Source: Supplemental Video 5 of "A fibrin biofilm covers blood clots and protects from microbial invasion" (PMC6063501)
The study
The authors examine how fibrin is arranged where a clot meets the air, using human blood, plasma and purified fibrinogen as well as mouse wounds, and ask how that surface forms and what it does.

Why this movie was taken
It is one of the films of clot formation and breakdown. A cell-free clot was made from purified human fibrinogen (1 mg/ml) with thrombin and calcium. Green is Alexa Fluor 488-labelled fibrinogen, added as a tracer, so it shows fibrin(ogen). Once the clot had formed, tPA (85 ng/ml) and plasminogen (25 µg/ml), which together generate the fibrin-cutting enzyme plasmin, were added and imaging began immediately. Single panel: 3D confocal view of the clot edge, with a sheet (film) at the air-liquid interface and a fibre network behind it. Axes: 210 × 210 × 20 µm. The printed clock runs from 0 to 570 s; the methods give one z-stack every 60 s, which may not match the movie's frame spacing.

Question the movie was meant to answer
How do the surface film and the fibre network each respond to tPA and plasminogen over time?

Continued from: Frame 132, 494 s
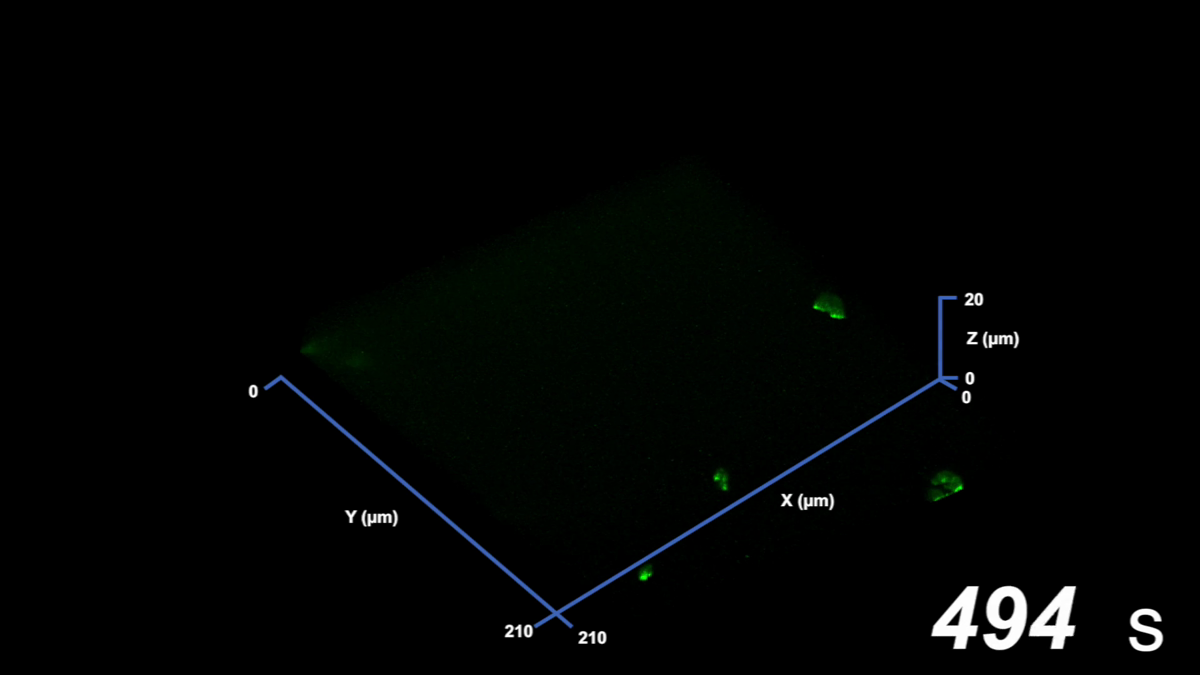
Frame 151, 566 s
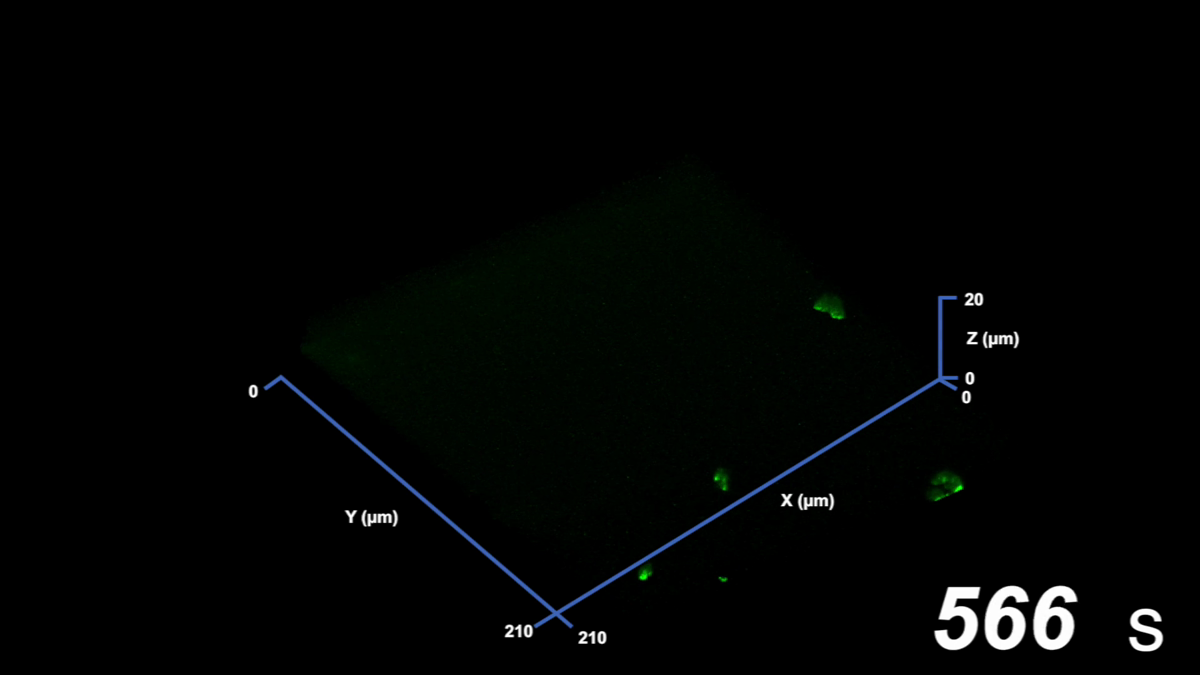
Lysis is essentially complete here: the last haze at the network's former corner fades toward a faint, almost uniform background, with no fibres or film reappearing. The corner fades while the background over the cleared area rises very slightly, so soluble labelled fragments are probably spreading through the liquid.

A tiny speck, barely visible at 494 s, moves about 15 µm in two steps and brightens before resting from about 543 s, though that rest may be one held stack. It is probably loose fibrin debris drifting or settling into the imaged volume, so its brightening need not mean new fibrin. The larger fragments keep their places while the speck moves past, which supports their being stuck to a surface. The piece cut from the film loses more than a tenth of its signal again, so it is still slowly shrinking or fading, while the others hold.

Overall, plasmin dismantled both forms: film and network opened together at one weak spot, the film broke up and left by 332 s, and distant fibres went last. One field without an enzyme-free control cannot rank their intrinsic resistance.

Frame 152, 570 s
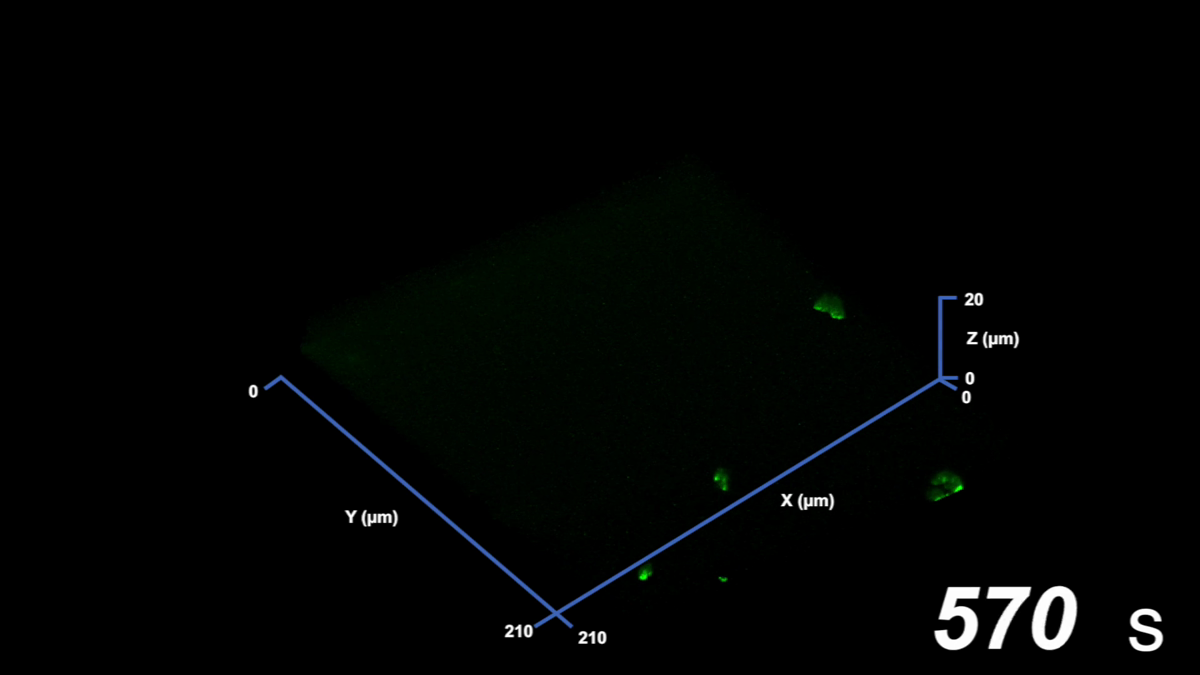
The fibrin does not visibly change in these last four seconds: the detached fragments and the small speck keep their places, shapes and brightness, and no film or fibre network remains in this volume. The interval probably falls within the stack held since about 543 s, so it cannot show whether plasmin is still active, whether the fragments are still dissolving, or whether the speck has truly settled.

The movie therefore ends with both forms of fibrin cleared except for a few fragments, which are probably stuck to a surface or poorly reached by enzyme. Film and network both gave way to tPA and plasminogen, and part of the film's loss was probably mechanical, as its fibre anchors failed. The order of loss is firmer than the rates, because new stacks appear about every 30 s on this clock while the methods give 60 s.

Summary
Thrombin-made fibrin forms two joined structures here: an interior fibre network and a smooth film at the air interface. tPA converts plasminogen to plasmin, which cuts both. Neither changes structurally through 60 s, though both dim by about a fifth and the three views share the same fine grain, so the lag is poorly sampled. By 90 s an existing gap widens and the thin film rim beside it is bitten back in the same step. The remaining network then shifts away from the opening, most near the hole and least at the far end, as a stretched mesh losing anchors would. Border fibres gather into bright bundles by 120–151 s, and the film's weakened end is severed by 181 s. Lysis advances across the clot: by 302 s the film is an island, and by 332 s it is gone from view. The network's last lobe loses alignment by 362 s, shrinks to an edge strip by 392 s, and its last distinct fibres are gone by 483 s. A few detached fragments remain at 570 s. New views arrive about every 30 s, so these times mark first appearance.

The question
Partly answered. Both forms give way to tPA and plasminogen: 0 s shows both intact, 90 s shows both opening at one spot, 302 s shows a film island and a divided network, and 392 s shows only network and fragments. The network opens internally and coarsens. The film stays mostly smooth while being notched, shifted, torn and lost in large pieces, which suggests mechanical failure alongside digestion. Fibres outlasted the film, but the last ones lay farthest from where lysis began. In the paper's plasma film with tPA (Supplemental Video 4), a folded film remnant instead persists after nearly all fibres are gone. This single field, without an enzyme-free control, cannot rank intrinsic resistance or separate dissolution from drift out of view.

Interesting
1. Lysis spreads from one existing gap, where the film was also thin, rather than opening the clot evenly. Local enzyme entry or overloaded strands could explain this (spread: confident; cause: uncertain). Labelled plasminogen, together with gaps cut by laser before enzyme is added, would separate the two.

2. The network retracts from the hole by up to several micrometres per step while detached fragments stay put from about 181 s, and fibres bundle before they disappear. Stored tension thus probably helps open the hole (fairly sure). Single fibres labelled with the same dye recoil or dissolve after plasmin and seldom bundle except where dense [PMC10081780]. Laser-cutting strands without plasmin would test recoil, and varying crosslinking would show whether tension alters lysis.

3. Persistent fragments have at least two origins. One is a piece cut from the film at 151–181 s, which loses over a third of its peak signal by 570 s. The others lie beyond the film's outer face. The nearest is faintly present at 0 s and shifts before settling by about 151 s, so it is not debris from the film's later tears. All of them brighten several-fold as the clot dissolves, by sinking into view or collecting released fibrin (cause: guess). Labelling film and network differently, imaging deeper, and adding an inhibitor would help.

